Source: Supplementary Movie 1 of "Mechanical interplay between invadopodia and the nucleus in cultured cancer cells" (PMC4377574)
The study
The authors use light and electron microscopy to examine invadopodia, actin-rich membrane protrusions with which cancer cells adhere to and degrade the extracellular matrix. Their main model is the cultured human metastatic melanoma line A375.

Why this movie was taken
It is a live-cell companion to fixed-cell staining of invadopodia and matrix-adhesion proteins. An A375 cell expresses TKS5-GFP (invadopodia core marker, presumably green) and Cherry-zyxin (adhesion protein, presumably red); overlap looks yellow. The colour assignment is inferred from the tags. Cells were replated on gelatin-coated glass and kept overnight in 25 µM GM6001, an inhibitor of matrix-degrading metalloproteinases, to let them spread. The inhibitor was then washed away and imaging began, one frame every 2 min for about 2 h. Single panel, two-colour overlay. The number at lower left (0/1/0 to 56/1/0) appears to be a frame counter, not a clock. The exact delay between washout and first frame is not stated. No scale bar.

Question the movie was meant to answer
After inhibitor removal, where and when do TKS5 and zyxin signals appear, and how do they change relative to each other over time?

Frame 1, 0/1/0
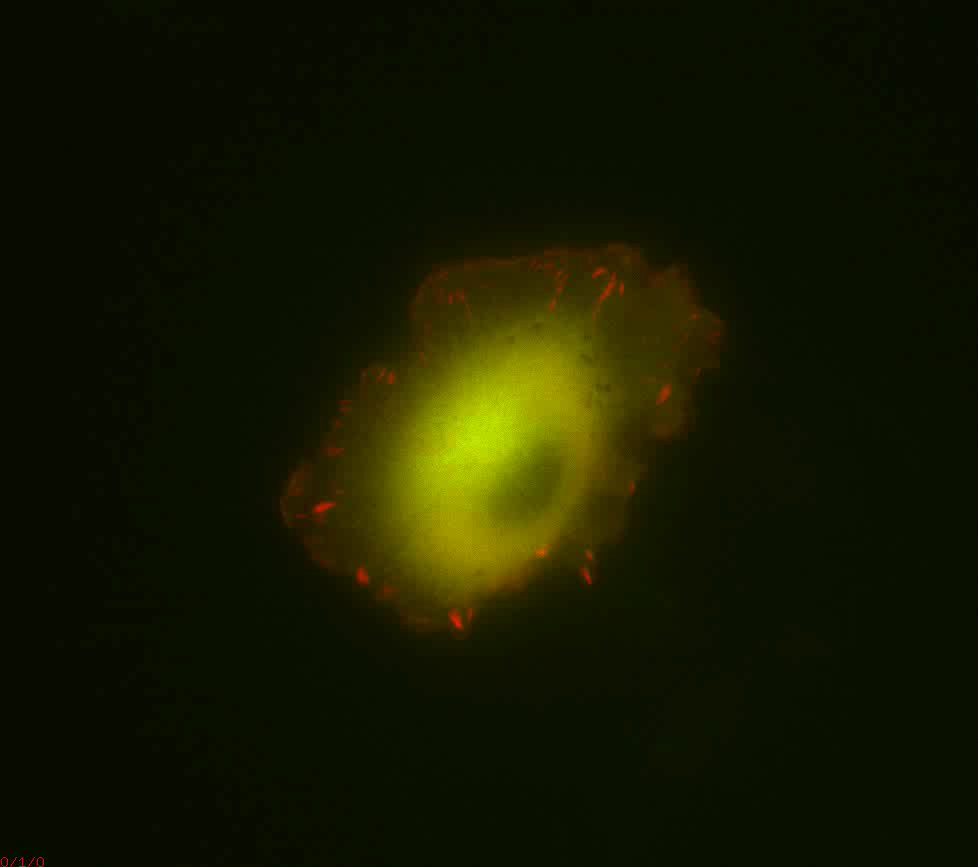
This A375 melanoma cell can grip gelatin in two ways. Focal adhesions link integrins to contractile actin bundles, and zyxin joins them as they mature under tension. Invadopodia are actin-rich protrusions built on the scaffold TKS5, which in other work binds membrane phosphoinositides downstream of Src, helps drive branched actin assembly, and supports delivery of proteases such as MT1-MMP. GM6001 blocks metalloproteinase activity, so the cell spread overnight on matrix it could barely degrade. Washing it out restores proteolysis, and the movie asks where TKS5 then gathers, and whether zyxin comes before, with or after it.

At this first time point the cell is anchored by focal adhesions, with no recognisable invadopodia. Zyxin is concentrated in short, elongated plaques around most of the margin, many pointing inward as expected where actin bundles pull on them, with finer ones in the broad, thin lamella. TKS5 forms no distinct puncta. It appears as a diffuse pool filling the thick cell body and is dimmer over the nucleus. Cytoplasmic zyxin overlaps it there, so this shared signal probably reflects cell thickness and out-of-focus light rather than co-assembly, and that haze could hide faint TKS5 clusters beneath the cell body.

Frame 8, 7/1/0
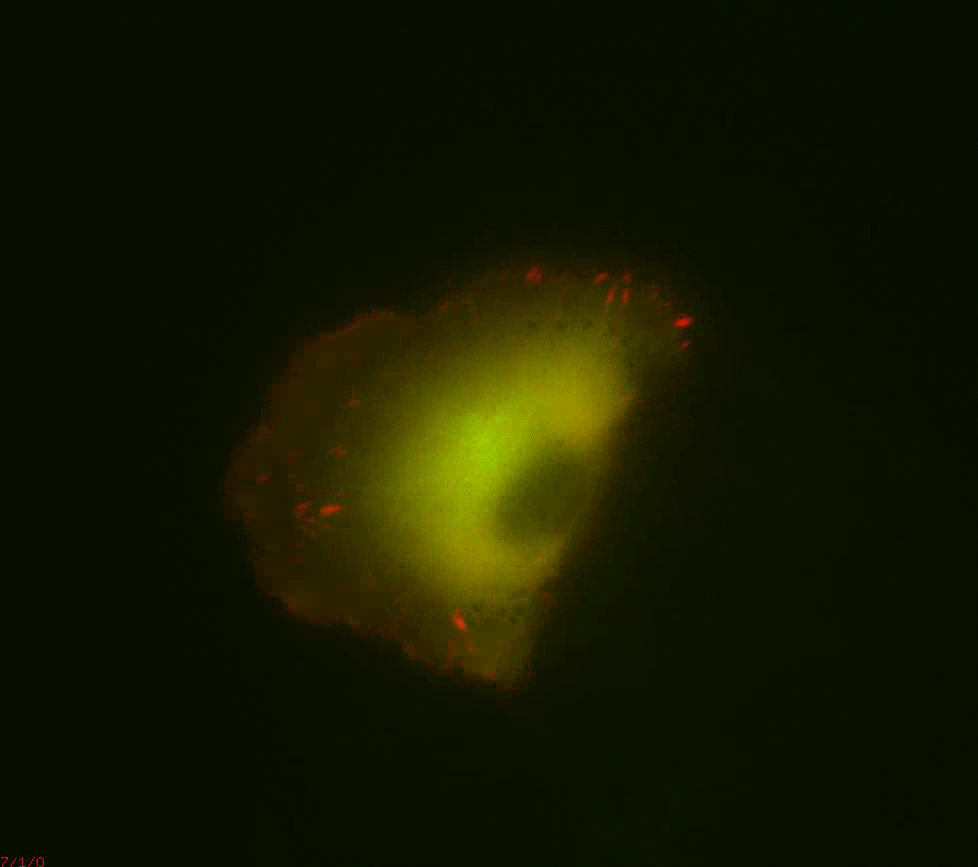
The cell is polarising: over roughly 14 minutes it withdraws the side nearest the nucleus and extends a broad lamella on the opposite side. Retraction is well under way before the lamella fills out. The nuclear-side zyxin plaques fade, and the margin tightens into a nearly straight edge between the two ends, as expected if contractile actin pulls it taut while adhesions release. Actin polymerisation probably drives the opposite edge forward.

There, older zyxin plaques stay nearly fixed while the margin advances well past them, so they behave as anchors to the gelatin. Only fine, weak zyxin marks most of the new edge, suggesting young adhesions under little tension; stronger plaques persist or form at the upper end.

TKS5 still forms no convincing puncta, only a diffuse pool brightest beside the nucleus, so adhesion remodelling precedes any visible invadopodia. Without an inhibitor-treated control, this movement cannot be attributed to restored proteolysis.

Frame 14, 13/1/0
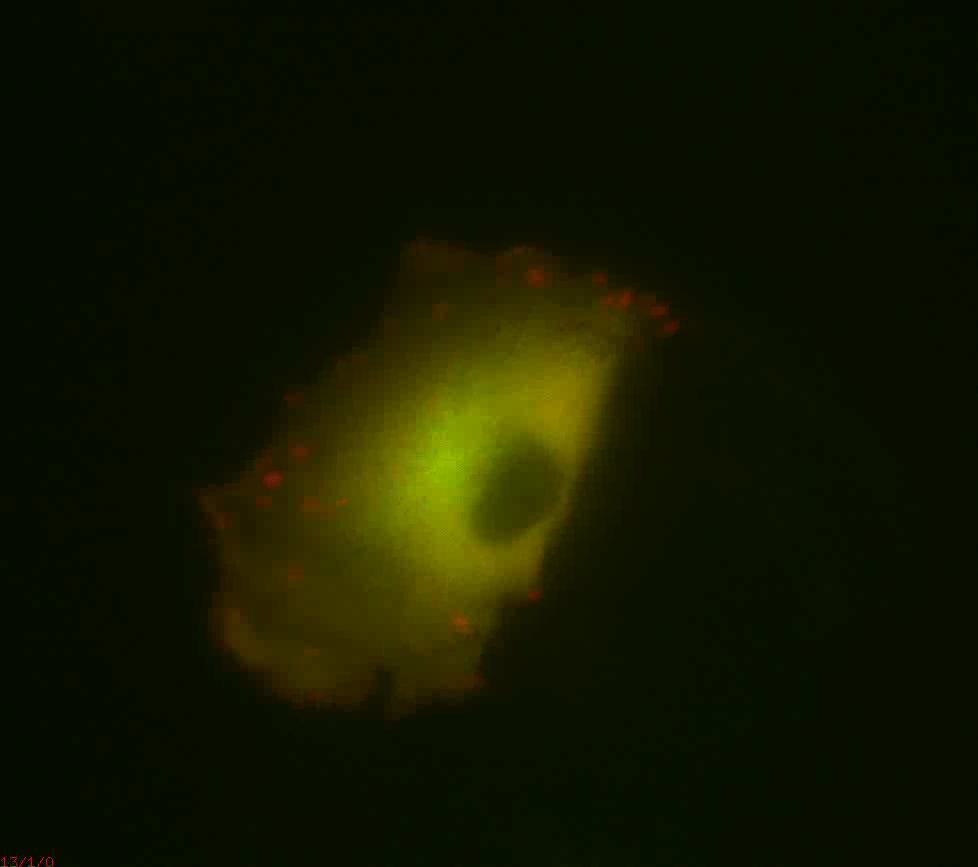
The cell is redirecting its protrusion rather than enlarging one steady front. The lamella first pushes farther out opposite the nucleus. Its upper flank then withdraws while the lower flank expands into lobes and a smaller lobe extends at the upper end, probably because actin assembly shifts between stretches of margin. A thicker rim along the lower front carries both diffuse signals, suggesting ruffling rather than TKS5–zyxin co-assembly.

As the upper flank pulls back, zyxin strengthens in plaques that stay nearly fixed and end up close to the margin, consistent with adhesions loaded by retraction. On the nuclear side, a zyxin plaque marks a corner in the receding edge, probably a point still pinned to gelatin, as the nucleus shifts slightly toward the lamella.

Older plaques deeper in the lamella weaken, but a late focus shift blurs all plaques, so disassembly is uncertain. TKS5 remains diffuse beside the nucleus, with no convincing invadopodial puncta after about 26 minutes of imaging.

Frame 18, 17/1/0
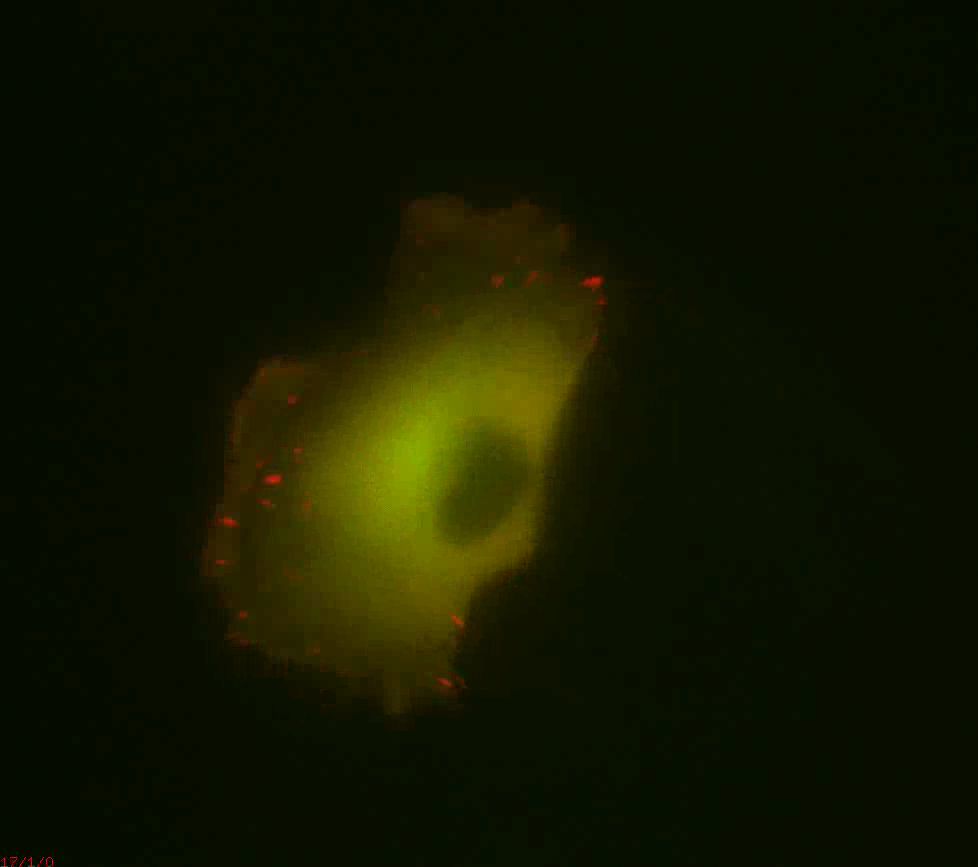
The cell releases its trailing side and re-extends the flank it had just withdrawn, so protrusion has switched back within minutes. At the upper trailing tip, the outermost zyxin plaques disappear as the margin recedes, leaving a bright plaque at the new corner. Whether the lost plaques disassembled or slid inward is unresolved. The pinned nuclear-side corner pulls in while its plaque moves with it and fades, as expected if a weakening anchor gives way under tension. The nucleus follows toward the lamella, probably drawn by actomyosin contraction.

The upper lobe advances steadily, and the re-extending flank passes zyxin plaques that hold their positions on the gelatin. The lower front loses its thick rim and pulls back slightly, fitting a transient ruffle.

Returning focus sharpens the plaques, so their brightening need not mean zyxin recruitment. Several inner lamellar plaques nevertheless remain faint, favouring real disassembly. TKS5 still forms no visible puncta there at about 34 minutes, though haze could hide them beneath the cell body.

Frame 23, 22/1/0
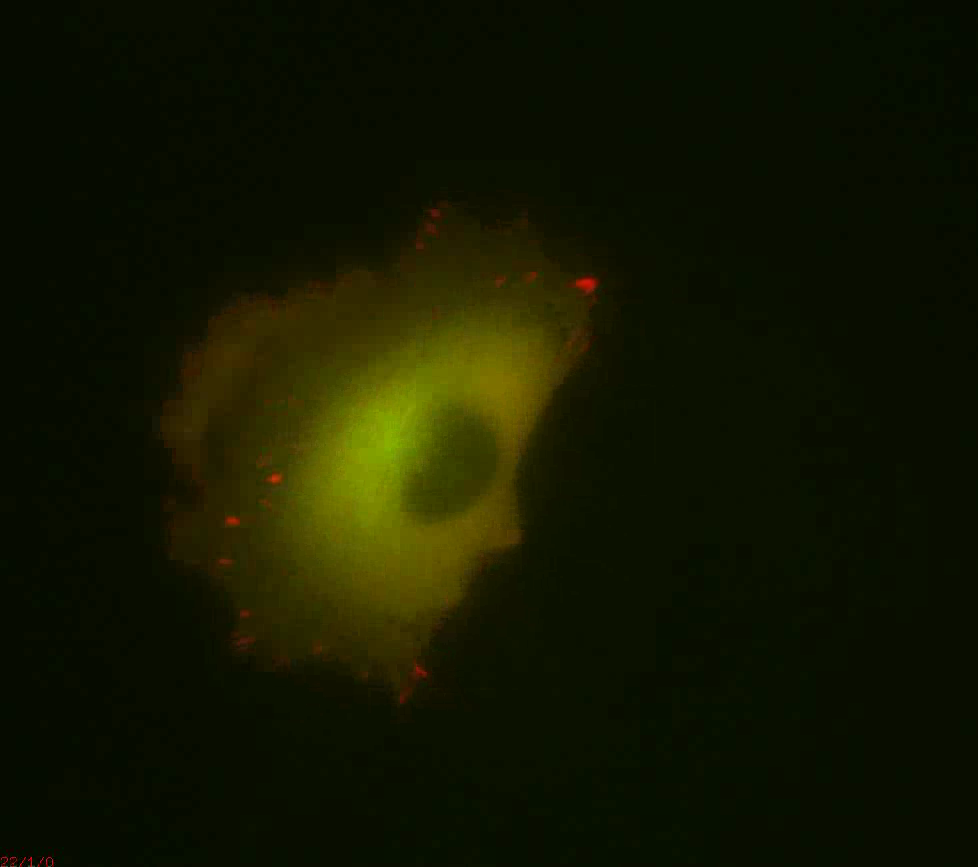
The cell is now moving toward its lamella: the front flank spreads outward and fills much of the notch beside the upper lobe, while the nucleus follows and the rear draws in. Actin polymerisation probably drives the front and actomyosin the rear. Several older zyxin plaques hold their positions as the front passes, but the uppermost one fades, so adhesion turnover is selective.

The upper lobe stalls and narrows, and a row of new zyxin plaques appears along its front-facing side, consistent with adhesions maturing as protrusion gives way to tension. At the lower rear, one plaque vanishes as its edge recedes, and its neighbour shifts inward step by step. That favours sliding there, probably by disassembly at the outer end and growth at the inner end. The large upper-rear plaque strengthens and shifts only slightly, so it still anchors that corner.

TKS5 stays concentrated beside the moving nucleus, without distinct puncta. After about 44 minutes, zyxin adhesions are turning over without visible invadopodia.

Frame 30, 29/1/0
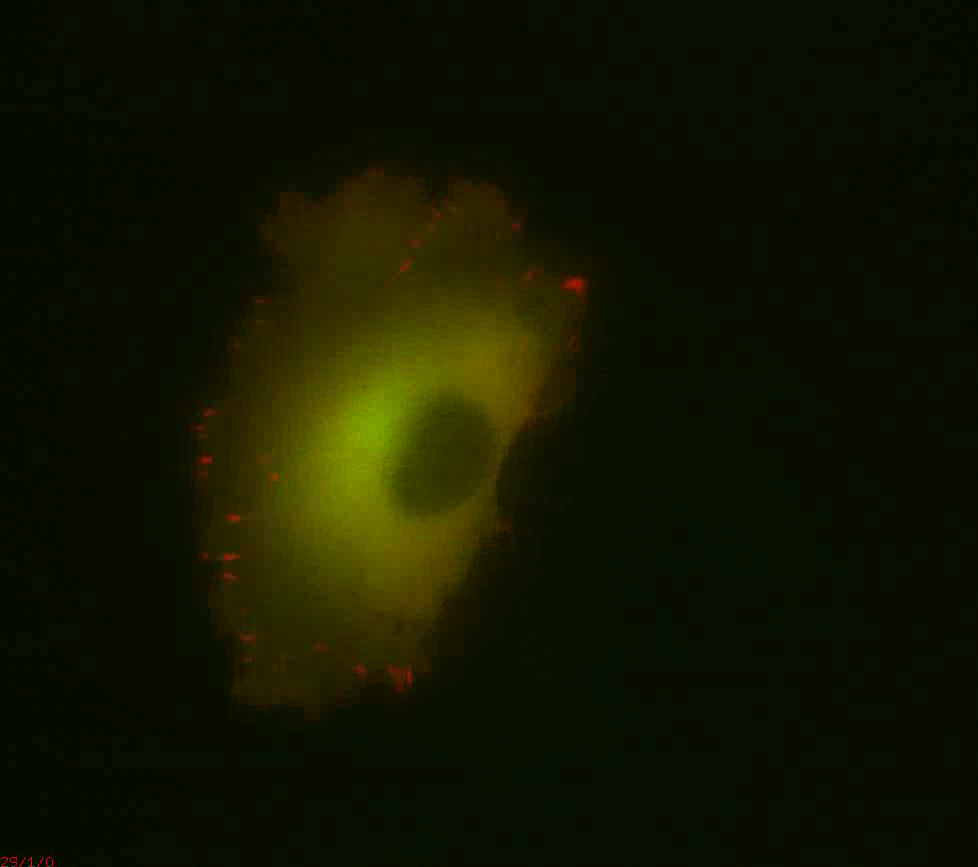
The cell turns its protrusion sideways: the front opposite the nucleus withdraws while a thick, ruffle-like rim shifts along the upper flank and becomes a broad lobe that fills the notch. Actin assembly probably travels along the margin, so the earlier movement toward the lamella was not a settled direction.

As the front draws back, zyxin plaques appear along its new edge and strengthen over several frames, consistent with adhesions maturing under tension and perhaps halting further retraction. The new lobe instead passes the upper row of zyxin plaques, which stay nearly fixed as others appear at the row's inner end. A lower lobe likewise spreads past existing plaques. An older inner plaque fades, the large upper-rear anchor slides slightly inward, and a small protrusion forms below it.

TKS5 remains diffuse beside the nucleus and forms no puncta at the new zyxin plaques, so after about 58 minutes adhesions still assemble without visible TKS5 recruitment.

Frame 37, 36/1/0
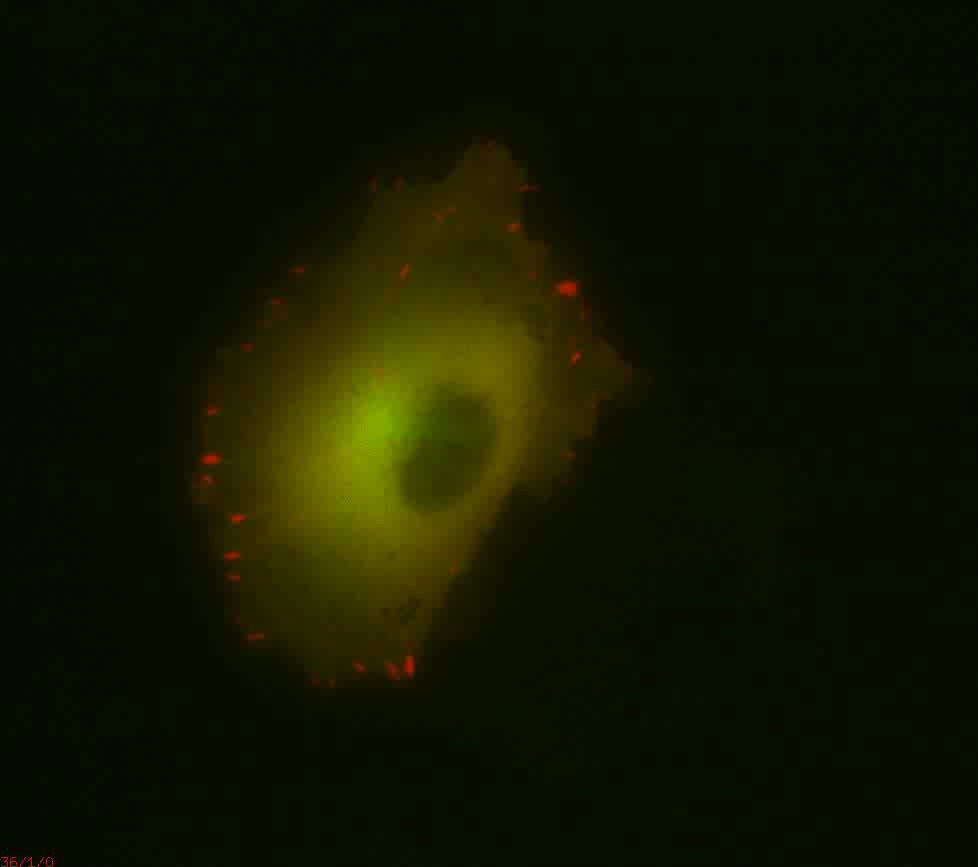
The cell now protrudes from its former rear, so its polarity is still unstable. The small protrusion below the large upper-rear anchor spreads around the nuclear-side edge, fills much of its concavity and extends outward to a point. Fine zyxin marks parts of its edge, while a stronger plaque lies behind it, consistent with local actin assembly followed by adhesion maturation.

Meanwhile, the ruffling lobe moves along the upper margin and narrows to a tip as its front-facing flank withdraws. Zyxin plaques appear along that withdrawn edge, again consistent with maturation as protrusion yields to tension. The lower lobe also retracts, several front plaques hold their positions, and intermediate plaques in the inner upper row fade while the innermost one stays bright, suggesting selective disassembly.

TKS5 remains a diffuse pool beside the nucleus. Its brightest patch narrows briefly near 70 minutes but largely widens again by 72, so there is no lasting redistribution, and no discrete puncta establish invadopodia.

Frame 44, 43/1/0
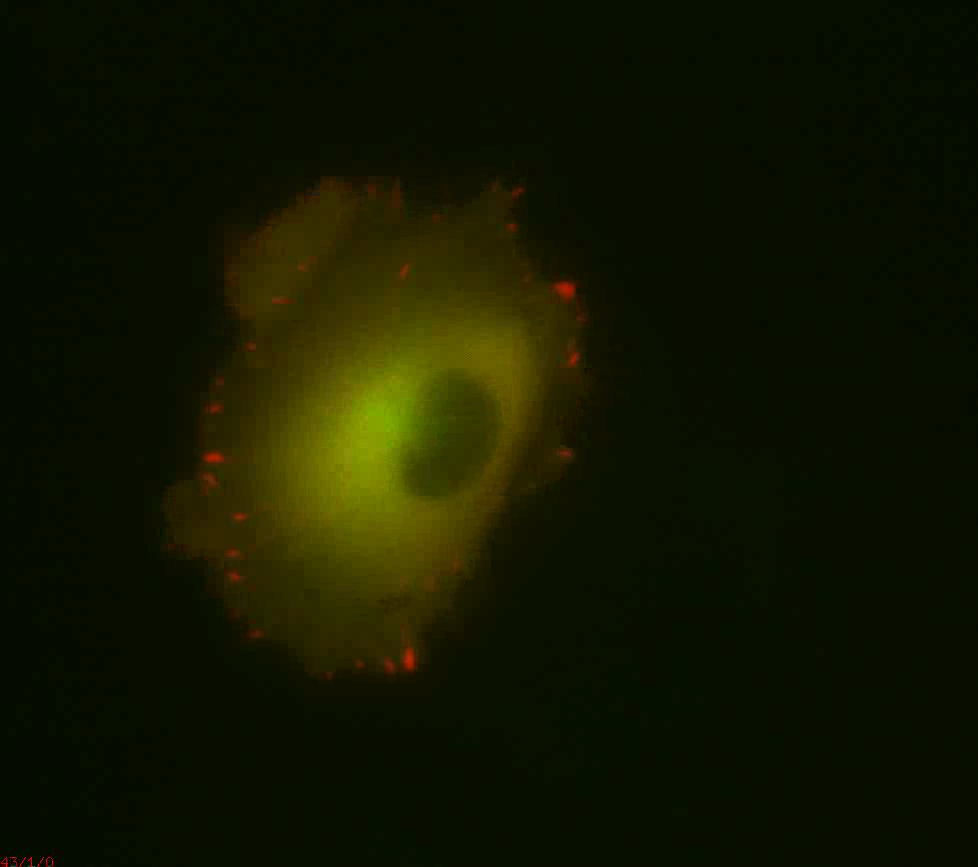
The cell abandons its rear protrusion and restarts protrusion at the front. The upper tip withdraws first. Two small lobes then bulge from the upper front flank and merge into one broad lobe, while another emerges lower on the front and the nuclear-side point draws in. The merged lobe carries more of both diffuse signals than the lamella behind it, so it is probably a thick, ruffling sheet driven by local actin assembly.

Both front lobes pass zyxin plaques that hold nearly still, so the adhesions formed during the previous withdrawal do not prevent renewed protrusion and may give it footholds. At the former rear, zyxin strengthens in two plaques as the point retracts, again linking maturation to tension. Small extensions with faint zyxin roughen the once-straight lower nuclear-side edge.

TKS5 stays concentrated beside the nucleus and forms no puncta in the lobes or at the plaques. After about 86 minutes, zyxin adhesions continue to remodel without visible invadopodia.

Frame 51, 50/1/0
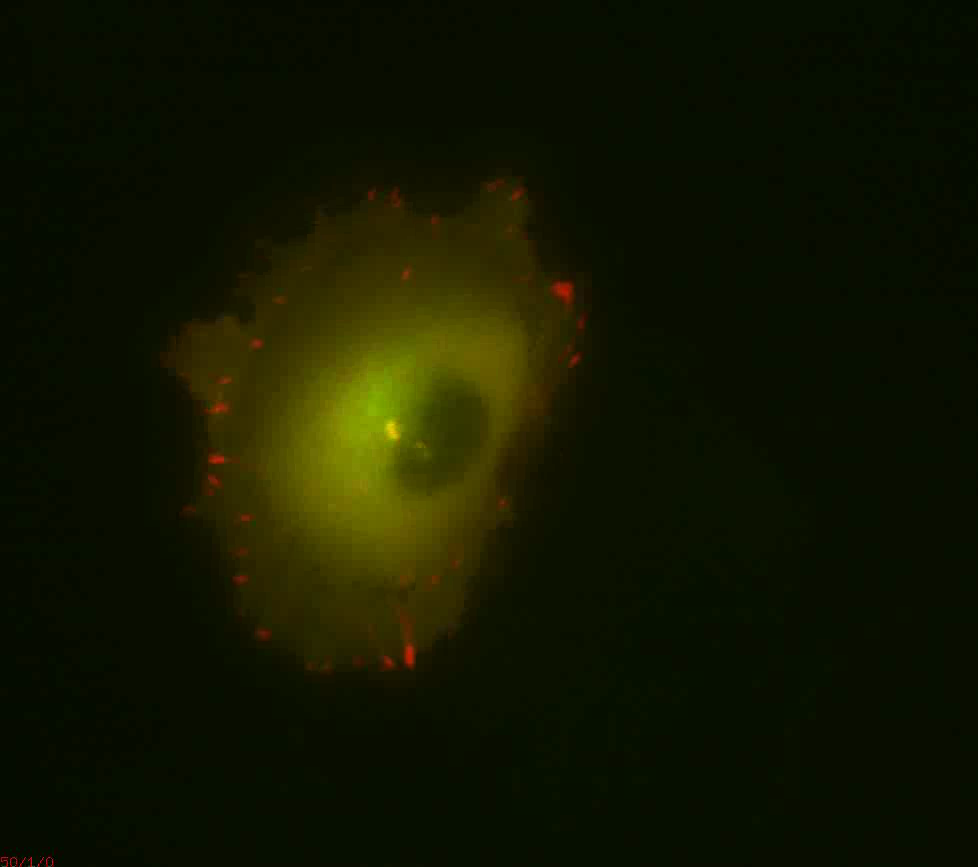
The cell now assembles its first probable invadopodia, away from its marginal adhesions. At about 88 minutes, TKS5 condenses into a punctum beside the nucleus, and a barely visible one within the nuclear outline becomes distinct by 90. The second probably lies on the ventral membrane beneath the nucleus, where the cell faces gelatin. Each site already carries zyxin when it first becomes distinct, and the two signals rise together, so 2-minute frames and blended colour do not show which protein arrives first. Zyxin's share then grows over the next 2 to 4 minutes. In other work TKS5 can bind zyxin (PMC7663256), and adhesion proteins form rings around invadopodial cores (PMC4430312). The growing zyxin share may therefore reflect an adhesion ring maturing around a core, though no ring is resolved here.

The two sites fluctuate out of step. The first becomes zyxin-rich at 92 minutes, loses about two-thirds of that signal by 96 while TKS5 falls by only about a fifth, and regains it by 100. The second peaks at 96 to 98 and then fades in both signals. Such asynchrony suggests local turnover rather than a focus change. Degradation itself is not visible, so protease activity remains unproven.

Meanwhile, the broad upper lobe withdraws, a smaller one emerges below it, and the rear point pulls in as its zyxin plaque disappears. Zyxin streaks extend inward from the lower plaques, probably along tensioned actin bundles; marginal plaques still lack TKS5 puncta.

